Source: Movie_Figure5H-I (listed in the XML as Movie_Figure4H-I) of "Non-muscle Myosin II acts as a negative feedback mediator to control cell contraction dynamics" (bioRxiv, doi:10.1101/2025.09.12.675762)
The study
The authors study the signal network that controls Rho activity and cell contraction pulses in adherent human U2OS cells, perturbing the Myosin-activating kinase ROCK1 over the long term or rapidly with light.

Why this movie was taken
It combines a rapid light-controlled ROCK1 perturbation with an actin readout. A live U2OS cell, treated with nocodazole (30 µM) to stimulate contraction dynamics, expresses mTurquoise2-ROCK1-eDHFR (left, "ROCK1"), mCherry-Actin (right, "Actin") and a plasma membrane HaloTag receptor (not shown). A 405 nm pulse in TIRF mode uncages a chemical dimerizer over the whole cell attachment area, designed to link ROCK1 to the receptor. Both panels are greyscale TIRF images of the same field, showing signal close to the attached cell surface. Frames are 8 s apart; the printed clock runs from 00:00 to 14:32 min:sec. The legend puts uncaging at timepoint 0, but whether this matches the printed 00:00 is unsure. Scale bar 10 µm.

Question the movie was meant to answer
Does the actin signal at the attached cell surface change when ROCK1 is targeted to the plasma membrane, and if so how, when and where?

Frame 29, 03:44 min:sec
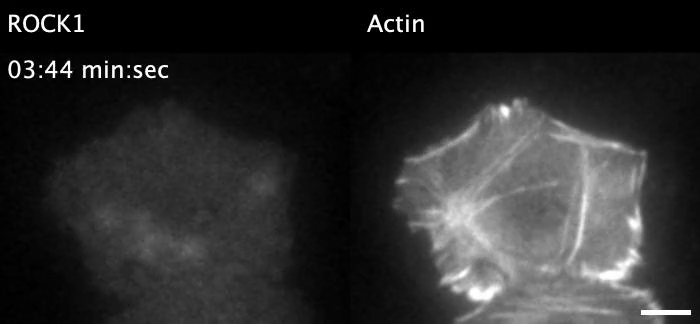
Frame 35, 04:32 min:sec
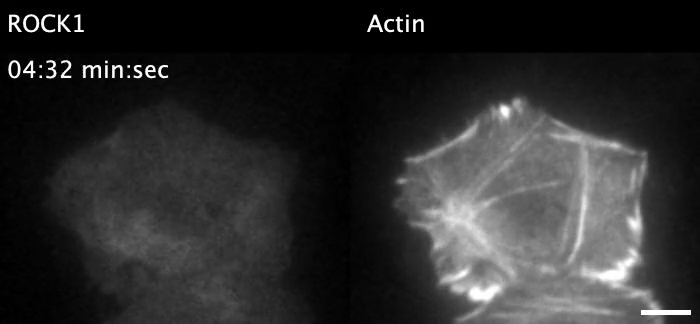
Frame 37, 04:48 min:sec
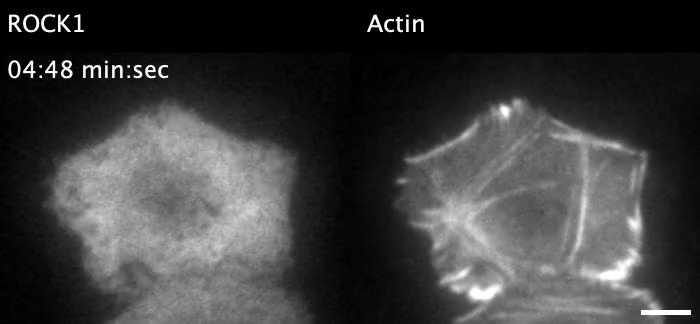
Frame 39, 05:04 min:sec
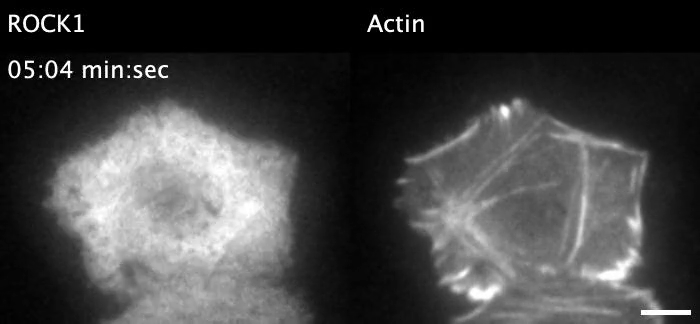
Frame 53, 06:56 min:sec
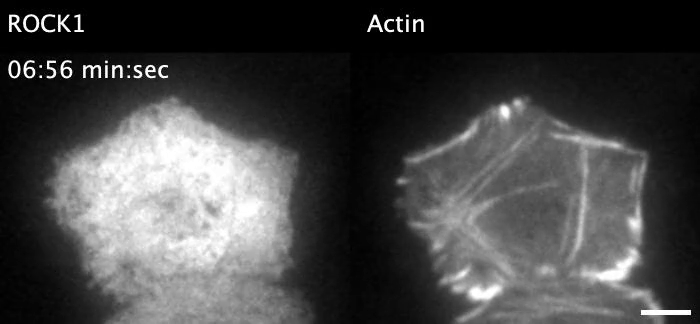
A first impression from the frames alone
Cortical actin is lost as fast as ROCK1 is captured, while adhesion-linked bundles stay. Seen: the haze between bundles thins from the first frames of ROCK1 capture and reaches a floor by about 05:44. Notes measured about 15% over the cell and about a quarter laterally. Corner actin, edge arcs and the long fibre remain. Established: ROCK normally stabilises actin by activating myosin and LIMK, so more membrane ROCK1 would simply be expected to preserve or bundle actin. Inference: tethered ROCK1 may sequester or inhibit active Rho and starve formins within seconds, or it may activate resident myosin that pulls loose filaments into bundles. Bleaching by the 405 nm pulse should be a single step and affect corners equally, but the fall continues over several frames and is uneven. A light-driven change in mCherry is not fully excluded.

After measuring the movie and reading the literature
Diffuse actin dims when ROCK1 reaches membrane
When light pulls the contraction enzyme ROCK1 to the underside of this cell, the diffuse actin signal there falls by about 16% within a minute while most, but not all, actin bundles keep their contrast; the source paper already reports the fall as a whole-cell average.

The tests that would settle the cause cannot be run here: there is no actin movie without dimerizer, with mutant ROCK1 or with a membrane marker. What follows is what is seen in one field.

The attached surface of this nocodazole-treated U2OS cell carries actin bundles, bright corners and a diffuse haze of finer cortical and soluble actin. ROCK1 is flat until frame 35 and then more than triples in a few frames, so the printed clock does not start at uncaging. From frame 36 the haze thins, by 16-17% overall and 23% in the lateral field. It falls in 211 of 213 blocks and in both cells of the field. The same measurement at 56 other times gives -7.6 to +4.3%. Fitted time constants are 14.5 s for ROCK1 and 18.9 s for haze.

The bundle claim must be narrowed. Fourteen of 18 unsaturated segments keep their excess over local haze, but four lose 9-19% and nine dim by more than 5% in raw signal, the long fibre among them. Pooled contrast is 0.95-1.05 of before, where a simulated uniform bleach gives 0.84. With flat focus and no drift, bleaching or defocus explains the pattern poorly; a change in evanescent depth is not excluded.

Two corrections matter. Actin was already declining from about frame 22, so the net effect is 7-11%. And the loss partly reverses: the lateral field is back by about frame 100 while ROCK1 remains high.

Why should a kinase that promotes contractile actin reduce it? In the companion movie the Rho sensor falls about 12% within three frames of capture, whereas myosin IIa in another cell is up only 1-2% at 24-32 s. Lower Rho output is a sensible cause. But spatial tests disagree between movies, the sensor recovers while ROCK1 stays, and kinase-lacking Rho-binding fragments did not inhibit the network in the same lab's related paper. Compaction by resident myosin is the main rival.

The source paper already reports the result: its abstract says ROCK1 recruitment depleted actin, Fig. 5H-I shows this cell, and Fig. 5J-K plots an immediate mean fall of about 5% in 26 cells. The paper's own measure gives -6.3% here. New are only the haze-bundle split with its exceptions, the kinetics, the prior decline and the partial recovery. The fall is real and published; its mechanism is open.

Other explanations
(1) Resident myosin, activated at once, compacts or fragments loose filaments: about 30%. For: pooled bundle excess rises about 5% in most settings; myosin can fragment membrane-bound actin in vitro (abstract). Against: excess was already rising before uncaging, 4 of 18 segments lose contrast, most segments stay within their null range or are small, and no convergence is visible. (2) 405 nm bleaching or photoswitching of mCherry: about 5-8% as main cause. Against: fall spread over several frames, pooled bundle excess not scaled down (about 1.05 against 0.84), myosin-mCherry under a whole-area pulse dips about 1.4% for a frame, Rho-sensor mCherry unchanged without dimerizer. For: 4 of 18 segments do lose 9-19%, and no actin control without dimerizer is shown. (3) TIRF depth or membrane lift: about 10%. Against: focus proxy and drift flat. For: it would act mainly on haze and there is no membrane marker. (4) End of an endogenous pulse alone: explains about a third to a half of the size, not the sevenfold slope change. (5) Fewer soluble actin monomers in the evanescent field: not separable, mCherry-actin reports both forms.

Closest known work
Nearest is the source preprint (opened): same event as a whole-cell mean. Left as new: the spatial split, kinetics, prior decline and partial recovery in one field. PMC13646499 (opened by passages; same lab): ROCK1 recruitment by light raises myosin IIa; overexpressed wild-type ROCK1 inhibits network dynamics whereas RBD-PHC1 and dPHC1 fragments without kinase do not, which weighs against simple Rho sequestration; F-actin only in fixed cells in the passages read. PMC7710677 (opened by passages): same method and network, Rho and GEF-H1 recruited; no ROCK1-actin result seen. PMC7877910 (opened by passages): U2OS myosin pulses reorganise cortical meshwork into bundles, with transient actin accumulation. PMC12013513 (opened by passages): anillin blocks the RhoA effector site, a precedent for effector competition. PMC3545444 and PMC4510849 (search abstracts only): myosin fragments membrane-bound actin in vitro; blocking ROCK causes apical F-actin accumulation in neuroepithelium.

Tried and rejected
Uniform bleaching and defocus as causes of the pooled bundle/haze difference (simulated). 'All bundles stay': rejected, 4 of 18 lose contrast and 9 of 18 dim by more than 5%. 'Bundles brighten': rejected, depends on filter size (0.95-1.05) and prior trend. Windows near frames 20-34 as null: excluded because they contain the event. Local ROCK1 gain as predictor of actin loss: 0.22 with edge blocks, 0.06 with edges eroded, dropped. Prior-ROCK1 pattern: only suggestive, rotated maps nearly match it and the Rho-sensor movie does not repeat it. Corner stability as evidence: weakened by saturation. One extrapolation of the prior trend as the net size: replaced by a range from four windows.

